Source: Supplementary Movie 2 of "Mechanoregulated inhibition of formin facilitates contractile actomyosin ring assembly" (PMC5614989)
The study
The authors rebuild part of fission yeast cytokinesis outside the cell, using purified proteins on beads that mimic the membrane-bound precursor nodes of the contractile ring. They test how the actin assembly factor formin Cdc12 and the motor myosin Myo2 behave when combined.

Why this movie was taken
It is a second example of the basic two-bead assay. There are no cells. Beads 1 µm across carry either Cdc12 (FH1FH2 fragment) or Myo2, in a flow chamber with actin monomers, profilin, ATP and methylcellulose. Dual-colour TIRF microscopy: green is labelled actin; red is SNAP549-labelled Cdc12 (the beads also autofluoresce). Yellow circles mark formin beads, the white circle a myosin bead, and the yellow arrowhead the pointed end of the filament being followed. Formin sits at the opposite, barbed end. Single panel; one frame every 5 s, clock in min:s from 00:00 to 09:40. Scale not given.

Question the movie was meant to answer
How do the actin filaments and the positions of the formin and myosin beads change over time when both bead types share a chamber?

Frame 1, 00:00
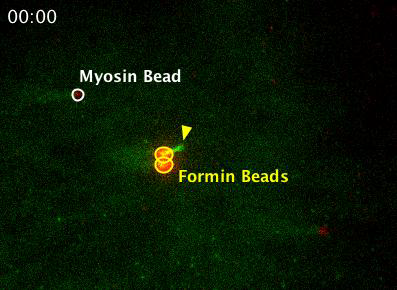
Cdc12 has just begun building actin on its bead. A short stub of labelled filament reaches out from the upper of two touching formin beads, with its pointed end little more than a bead's width away, while the Myo2 bead lies about ten bead diameters off with no visible filament joining it.

In fission yeast, each membrane node matures to carry both Myo2 and Cdc12, and myosin in one node pulls on actin from its neighbours to gather nodes into the ring (PMC9467510). The assay splits these roles, so each bead carries one activity. Cdc12's FH2 dimer holds the barbed end while its FH1 domains feed in profilin-actin, so subunits add at the bead and the older pointed end is pushed outward. Methylcellulose keeps the filament close to the surface, within TIRF view. Myo2 uses ATP to step toward barbed ends, so a filament it caught should be pulled in a way that brings the Myo2 and formin beads together, if either can move. That would also put tension on the formin while it is still adding subunits, and the assay can test whether assembly changes under that pull.

For now growth is probably free of any myosin pull. The stub points away from the Myo2 bead, so contact will depend on the filament growing longer and bending or swinging round.

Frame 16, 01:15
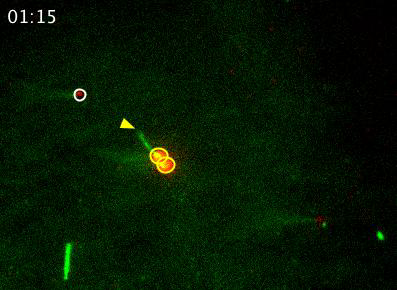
Cdc12 keeps elongating its filament while thermal motion turns that filament toward the Myo2 bead, with no sign yet of myosin capture. The filament is now more than half again as long, measured from the bead's centre. Because the formin holds the barbed end, new subunits enter at the bead and push the pointed end outward.

The filament swung from the far side of the bead to the Myo2-facing side, dipped away, then swung back. Reversals like these fit Brownian searching better than a steady motor pull. The two formin beads pivot as a pair, which accounts for some of the swing, but the filament also changes angle while they hold still, so its attachment is probably flexible. Its tip remains well short of the almost stationary Myo2 bead.

Elsewhere, brighter free filaments appeared, probably drifting into the TIRF layer. In other formin assays, filaments built from profilin-actin look dimmer because profilin binds labelled actin poorly, which could explain the contrast here.

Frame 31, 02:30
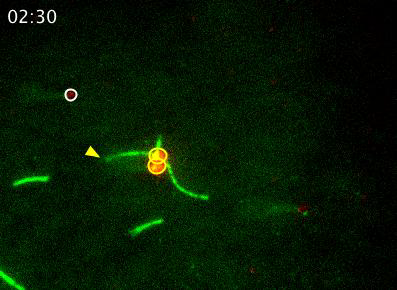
Cdc12 keeps building its filament at a roughly even pace without any myosin load. Measured from the bead's centre, the filament gains a bit under two-thirds in length over 75 s and stays dimmer than the free filaments, as expected if profilin-actin is its main source of subunits. As it lengthens, it flexes and swings away from the Myo2 bead, so its pointed end is no nearer despite the growth. Myo2 has probably not captured it: the formin pair only pivots near its original position, and the Myo2 bead wanders slightly without approaching.

A second, brighter filament turns up beside the lower formin bead at 01:55, between one frame and the next and already about four bead widths long, so it swung or drifted into TIRF view rather than nucleating there just then. By 02:30 it shows more length, and a short piece protrudes above the upper bead. One filament lying across both beads could explain this, as could separate formin-bound filaments; these frames cannot show whether Cdc12 holds either piece.

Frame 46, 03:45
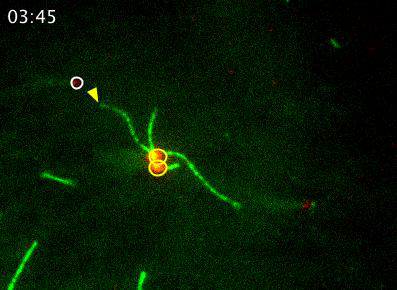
Cdc12 goes on feeding subunits into its filaments, and the tracked pointed end has now come within two to three bead widths of Myo2. That filament is about half again as long. It swings toward Myo2 in steps and ends in a slack S-curve, which fits thermal bending rather than tension. The gap has more than halved through growth and swinging: the formin pair stays in place, and Myo2 drifts by about a bead width without approaching it, so capture is unlikely so far.

The second filament and the piece above the upper bead each lengthen by about as much as the tracked one, and they swing independently. This favours separate Cdc12-held filaments over one lying across both beads, though the barbed ends remain unseen. A new short filament appears beside the lower bead by 03:45, either recently nucleated or previously out of view.

A short free filament tumbles nearby with little change in length, so growth is clearest at the formin beads.

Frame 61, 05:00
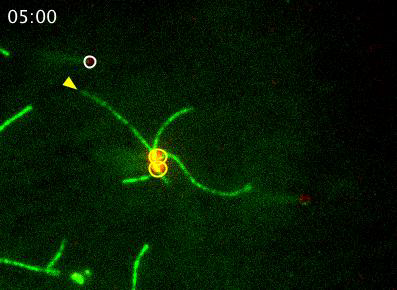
Cdc12 keeps extending its filaments, but the search for Myo2 makes no net progress because the target has moved. The tracked filament gains a little over a quarter in length. Its pointed end first swings in front of the Myo2 bead, then across to its other side, while the gap stays at roughly two to three bead widths. The Myo2 bead shifts nearly two bead widths, mostly sideways and slightly away from the formin pair, as expected of a loosely held bead rather than a motor reeling in a filament. The filament is almost straight by 05:00, but with its tip free this is probably a passing thermal shape rather than tension.

The short filament at the lower bead swings beneath it to the far side and lengthens by more than half, supporting growth at the bead. The upper one also grows and tilts independently, reinforcing separate attachment; any gain in the longest is less clear. A short free filament tumbles without clear lengthening, so elongation remains most evident where Cdc12 is present.

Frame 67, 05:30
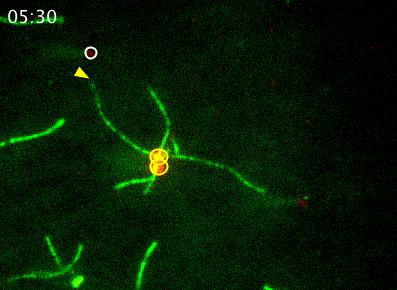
Myo2 still shows no sign of having captured the tracked filament, although thermal swinging now brings the pointed end closer than before. The filament bends and sweeps across beneath the Myo2 bead. Its tip comes within roughly one and a half bead widths of the bead's centre at 05:20–05:25, then falls back to just over two by 05:30. The filament stays curved and slack, the formin pair holds its place, and Myo2 drifts slightly away, none of which suggests motor pulling. The pointed end fades, probably because it rises out of the TIRF layer, so a brief unseen contact cannot be excluded.

The tracked filament lengthens only slightly in these 30 s, about the amount bending could disguise. Growth is clearer in the short filament at the lower bead, which gains roughly a quarter, and in the upper one as it swings across. A short stub beneath the lower bead also extends, probably another Cdc12-built filament. A small piece beside the upper bead from 05:20 could be newly nucleated or a drifting fragment.

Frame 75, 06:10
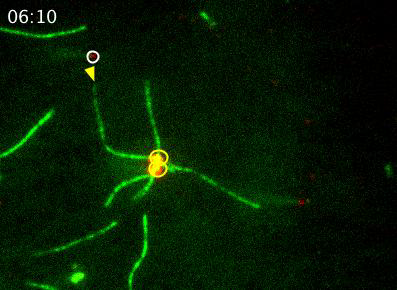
Cdc12 continues to lengthen the tracked filament, but Myo2 has still not visibly captured it. The filament gains roughly an eighth in 40 s, mostly as added slack. It leaves the formin bead sideways, then bends sharply toward Myo2, its outer half nearly straight by 06:10. The pointed end swings out to about three bead widths from Myo2, then returns to about two, pointing at the bead. Thermal bending explains this best; a pull should straighten the filament. A brief snag on the surface or contact by a dim, unseen tip could also help form the bend. The formin pair stays put, and Myo2's small shift is within its usual wandering.

The short filament and stub at the lower bead each gain about a quarter, whereas the upper filament and the longest one show no clear growth, so not every attached filament need be elongating on active Cdc12. The small piece beside the upper bead was probably a drifting fragment rather than newly nucleated, because a similar piece tumbles away from 05:35.

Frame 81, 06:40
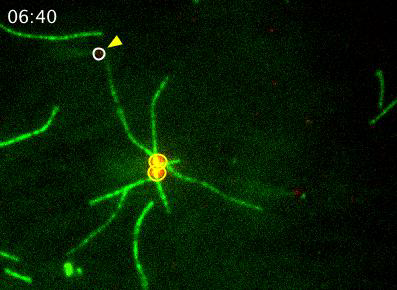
The tracked filament has now grown and straightened enough to reach Myo2, giving the motor its first good chance to bind. Its pointed end comes up to the bead's edge by 06:30 and lies just past its side by 06:40. The filament gains roughly a tenth in length, but most of the advance comes from the sharp bend opening into a gentle curve. Thermal unbending could do this alone, as could an early pull. A motor stepping toward the barbed end would also drive the pointed end past the bead, so an early, weak capture is possible.

Sustained traction is not yet evident: some slack remains, and the distance between Myo2 and the formin pair is essentially unchanged. The filament's dim outer end makes direct contact hard to judge.

Cdc12-associated growth continues elsewhere. The upper filament and the shorter one at the lower bead each lengthen by roughly a seventh, so the upper one's earlier lack of clear growth was probably not a permanent stop; the longest still shows no clear gain.

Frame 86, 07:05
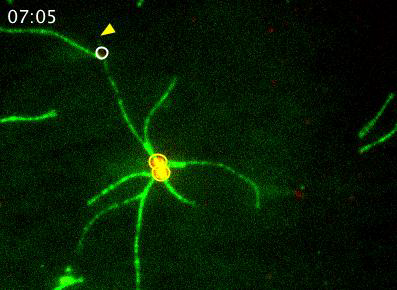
Myo2 has probably now captured the tracked filament and is taking up its slack. The filament's gentle curve straightens into a nearly direct line between Cdc12 and Myo2, while the marked pointed end moves from beside the motor bead to about a bead width beyond it by 07:00–07:05. A motor stepping toward the barbed end would drive the pointed end outward like this. Because the filament lines up with Myo2 across successive frames rather than swinging away, this supports the early capture suggested at 06:40. Growth at Cdc12 plus thermal straightening could still contribute, and the segment past Myo2 is too dim to trace reliably.

The distance between Myo2 and the formin pair is essentially unchanged, so any pull has not yet moved the beads. The formin pair's slight pivot is within its earlier range.

A bright free filament swings its end against Myo2, and another reaches the lower formin bead; either could be bound or just passing. The short filament beneath that bead keeps lengthening.

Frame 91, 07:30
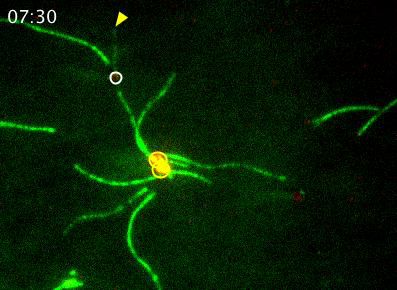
Myo2 has now captured the filament and is hauling its bead toward Cdc12, confirming the probable capture at 07:05. The centre-to-centre gap falls by about a quarter, roughly two and a half bead widths. Nearly all the movement is by the Myo2 bead, while the formin pair stays put. As the gap shortens, the dim segment beyond Myo2 lengthens by nearly three bead widths; the pointed end swings sideways but stays about as far from Cdc12 as before, as expected if the motor walks along the filament toward its barbed end. Drift alone would not readily produce this matched exchange.

Progress is uneven: half of the approach comes in one step by 07:10, followed by a stall with slight backsliding until 07:20, then a steadier approach. The bend that persists between the beads suggests low or fluctuating tension. Total filament length changes little, but over 25 s that is too short a test of growth under pull.

The upper Cdc12-associated filament also closes against the tracked one. From 07:20 the two run together for several bead widths out from the formin bead before parting, either crossing or pressed together by methylcellulose. The bright filament near the lower formin bead separates from it by 07:30, so it was probably only passing.

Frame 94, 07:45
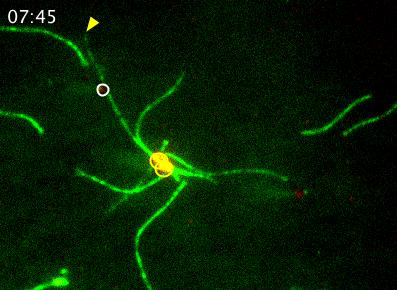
Myo2 still holds the filament, but its haul toward Cdc12 has paused. The centre-to-centre gap barely changes over these 15 s, while the Myo2 bead shifts sideways by about one and a half bead widths. That carries it in an arc around the stationary formin pair at nearly constant radius, as expected of a bead tethered by the filament. The filament between them bows at 07:35, then straightens by 07:45, so the motor or the bead's swing has taken up slack and the link may now carry some tension.

The dim segment beyond Myo2 still lengthens by a little under one bead width, more than the lost slack readily supplies. Continued growth at Cdc12 could feed in the rest, letting Myo2 walk without closing the gap, but the faint, flexing tip makes so small a gain uncertain.

The bright filament that reached Myo2 earlier has moved farther from the bead, so it was probably passing rather than captured.

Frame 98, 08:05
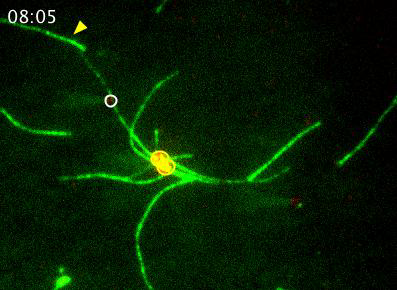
Myo2 resumes hauling its bead along the filament toward Cdc12, so the pause at 07:45 was temporary. The centre-to-centre gap shrinks by roughly 15%, a little over one bead width, while the formin pair stays in place. More than half of that comes in a step by 07:50; the gap then stalls and afterwards closes slowly.

During the stall the filament between the beads buckles into an S by 07:55, though Myo2 has not moved closer, and it is nearly straight again by 08:05. Cdc12 adding subunits faster than Myo2 takes them up could create this slack, as could filament slipping back through weakly bound motors. Either way, tension is intermittent rather than sustained.

The dim segment beyond Myo2 lengthens by about as much as the gap closes, supporting continued walking toward the barbed end. A bright free filament overlaps its tip at 08:05, so growth of the whole filament remains uncertain. Away from the motor, the short stub on the upper bead and the filament reaching sideways from the lower one both lengthen modestly, consistent with continued Cdc12 assembly.

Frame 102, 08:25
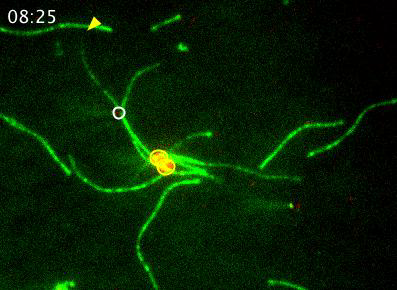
Myo2 keeps walking toward the barbed end, and its bead is drawn in faster late in this interval. The gap to the stationary formin pair falls by about a fifth, a little over one bead width. The approach is slow until 08:15, and most of the closing comes in the last 10 s. The dim segment beyond Myo2 lengthens by roughly one bead width, so filament again passes through the motor. A bright free filament still overlaps its tip, leaving growth under pull unresolved.

The second Cdc12-associated filament, the upper one, already lay across the tracked filament near Cdc12. The point where they part now shifts outward as Myo2 comes in, reaching the bead's edge by 08:20, and by 08:25 they run side by side between the beads. Myo2 may have caught this filament too, which would give its motors a second track, but chance crossing or methylcellulose crowding could also align them.

The stub on the upper bead appears to nearly double in length by 08:20, too quickly for its earlier growth, so swinging into TIRF view probably contributes. By 08:25 it has a bright outer tip on a dimmer stalk. In other formin assays, formin-built stretches are dim because profilin binds labelled actin weakly (PMC11773026), so this may be a spontaneously started piece that Cdc12 is now extending.

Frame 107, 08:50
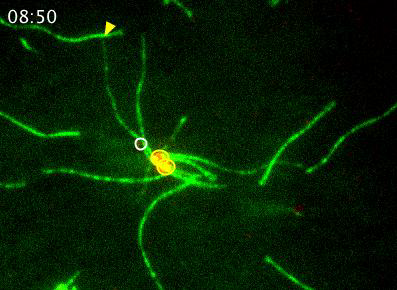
Myo2 makes its fastest sustained approach yet, bringing its bead most of the remaining way to Cdc12. The centre-to-centre gap barely changes until 08:30, then closes by about 60%, nearly three bead widths, and does so fastest in the last 5 s, at about the speed of the first step at 07:05–07:10. The formin pair again stays in place.

The second filament has probably been captured too. The point where the two filaments meet travels with the Myo2 bead, and both segments beyond it lengthen by about as much as the gap closes or slightly more. A chance crossing would not readily do this, so the motor is probably walking along two Cdc12-built tracks toward their barbed ends. More engaged motors, or less drag or fewer surface snags, could explain the sustained run, but the equally quick first step came with no visible second track at the motor.

Between the beads the filaments bow apart from 08:35 to 08:45, so tension is probably low even as the bead advances. Slack fed in by Cdc12 could cause this, but any net growth of the tracked filament is within measurement error, and its tip lies near a bright free filament.

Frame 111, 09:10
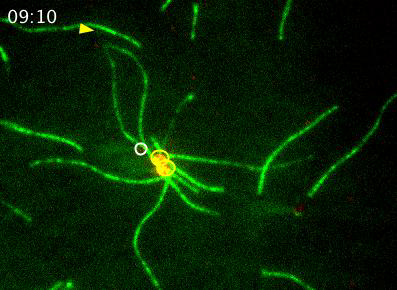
Myo2 has nearly run out of distance to close, and its bead slows sharply beside the stationary formin pair. The centre-to-centre gap holds until 09:00, then shrinks by only about a tenth, around a quarter of a bead width. Close crowding of beads and actin, surface drag or compressed filament in the gap could resist further approach.

The second captured filament still lengthens beyond Myo2, by about one and a half bead widths, far more than the gap closes. This fits Cdc12 adding subunits at the barbed end while Myo2 walks along the filament at a similar rate, though a tip rising into TIRF view or uptake of hidden slack could contribute.

The tracked filament shows no clear gain. By 09:10 both dim outer ends bend together, clear of the bright filament that overlapped them, so that filament was probably not joined to either. The tracked filament can now be measured, and it is within about a bead width of its length at 07:05. At its pace before capture it would have gained more than three bead widths, so Cdc12 has probably slowed sharply on the filament Myo2 has pulled longest.

The filament reaching sideways from the lower bead does lengthen, so actin supply has not run out. The upper stub's visible length jumps up and down too fast for growth alone.

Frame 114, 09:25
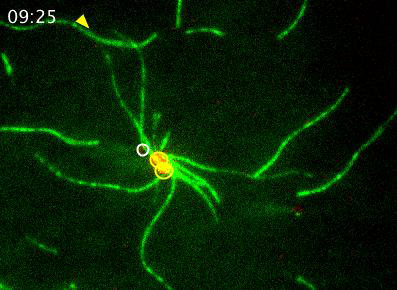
Myo2 is held close beside Cdc12 rather than still travelling. The centre-to-centre gap shrinks by about a quarter by 09:20, then reopens to only a tenth below its starting value at 09:25. Such a rebound fits a motor working against close-packed beads and actin, with motors letting go and rebinding, but bead jiggling and the slight turn of the formin pair could produce it too. Either way, it is not net hauling.

The two captured filaments draw together just beyond Myo2. They leave the bead separately at 09:10, but by 09:25 run side by side for nearly two bead widths before splaying apart. The fan of filaments on the far side of the lower bead also gathers, with no marked Myo2 bead there, so methylcellulose crowding is a likelier cause than the motor alone.

Both pointed ends again overlap the bright free filament, hiding any small gain. Two short filaments on the upper bead behave differently. The bright-tipped, dim-stalked one swings toward Myo2 and shows about a third less length, too fast for anything but tilting out of the TIRF layer. Beside it a separate, newer stub lengthens slightly from frame to frame while pivoting, consistent with Cdc12 assembly, though tilt could contribute.

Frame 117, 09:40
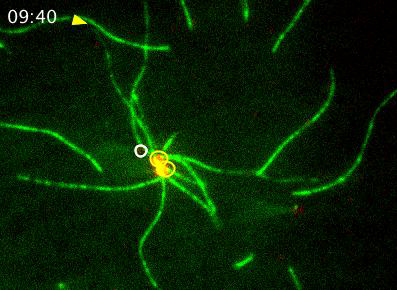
Myo2 stays parked beside Cdc12, with no further net hauling. The gap is essentially unchanged over these 15 s, while the formin pair pivots in place.

The two filaments' hold on Myo2 looks less secure. From 09:30 they separate near the beads: one strand leads to Myo2, while another runs past it straight toward Cdc12. Their meeting point shifts outward by about two bead widths by 09:40. Myo2 may have released one filament, but slack in a still-bound filament could open the same loop. The bright-tipped short filament swings in beside them, its tip reaching the meeting point at 09:40, but the two strands are already apart before it arrives, so it did not make the loop.

The second filament's far end emerges beyond the bright free filament and extends to the edge of view. This fits continued Cdc12 assembly after the beads have met, though part of the gain is probably the tip coming into view. The sideways filament from the lower bead gains only slightly. The tracked filament, followed as far as the bright filament that masks its tip, is still no longer than it was at 07:05, so any growth since capture has been small.

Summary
Cdc12 on the bead holds each filament's barbed end and adds profilin-actin there, pushing the pointed end outward. From 00:00 to 06:40 the tracked filament grew steadily from a stub, by about three bead diameters every 100 s, bending and swinging by thermal motion, while the formin pair only pivoted and the Myo2 bead wandered. Its tip reached Myo2 at 06:30–06:40, and capture was probable by 07:05. From 07:05 to 08:50, Myo2 walked toward the barbed end and carried its bead to Cdc12. Progress was uneven: a quick first step by 07:10, pauses near 07:45 and 08:25–08:30, and the fastest sustained run from 08:30 to 08:50. As the gap closed, filament emerged beyond the motor, which drift would not readily explain. Slack between the beads suggests that tension came and went. A second formin-built filament, lying against the first near Cdc12 from 07:20, was probably caught too, from about 08:20. After 08:50 Myo2 slowed and stayed beside Cdc12, where crowding probably limited further approach. The tracked filament stopped lengthening measurably after capture, while several other formin-attached filaments kept growing.

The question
The movie answers clearly for bead positions: the Myo2 bead travels to a nearly stationary formin pair, closing about five-sixths of the gap between 07:05 and 09:40 (compare 07:05, 08:25 and 09:40). Taking a bead as 1 µm, it approached at about 0.09 µm/s on average until 08:50, well below the 0.54 µm/s gliding speed the authors report for Myo2, so drag, few engaged motors or snags probably held it back. Steady growth of the tracked filament before contact is also clear (00:00 to 06:40). Capture is inferred from later hauling, because first contact was dim. Growth after capture was undetectable: bright filaments often masked the tip, but any gain was within about a bead width or so, where the earlier pace would have added over four by 09:40. This movie has no inactive motor. In the paper's companion movie with an inactivated (NEM-treated) Myo2 bead, the held filament goes on growing into long loops and the bead is not hauled to the formin. One example cannot show how often this happens or measure force.

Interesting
First, pulling probably slows Cdc12. From 07:05 to 09:40 the sideways, uncaptured filament nearly doubled, while the tracked one gained nothing measurable. Active pulling fits better than binding alone, given the inactive-myosin movie, and in the companion movie with formin mDia2 the pulled filament keeps lengthening. Force is reported to slow Cdc12 FH1FH2 working with profilin (PMC6056239). I am fairly confident that growth slowed and moderately confident of the cause, because the longest uncaptured filament also stalled, from about 05:15 to 06:40, without myosin. Elongation rates before and after capture across many filaments would test it.

Second, one Myo2 bead probably used two tracks. The second filament kept lengthening after its capture, so load may be shared unequally. I am fairly confident of two tracks by 08:50, but not that they sped up the bead: the first step, at 07:05–07:10, was as fast with one. Comparing bead speed with captured filament number, at varied Myo2 density, would test it.

Third, filaments also gathered on the formin beads' far side, away from the marked Myo2 bead (08:25, 09:40). Methylcellulose alone bundles actin above about 0.2% (PMC2443286), though its concentration here is not given, so side-by-side filaments do not prove motor action. I am moderately confident; omitting Myo2 and varying methylcellulose would test it.

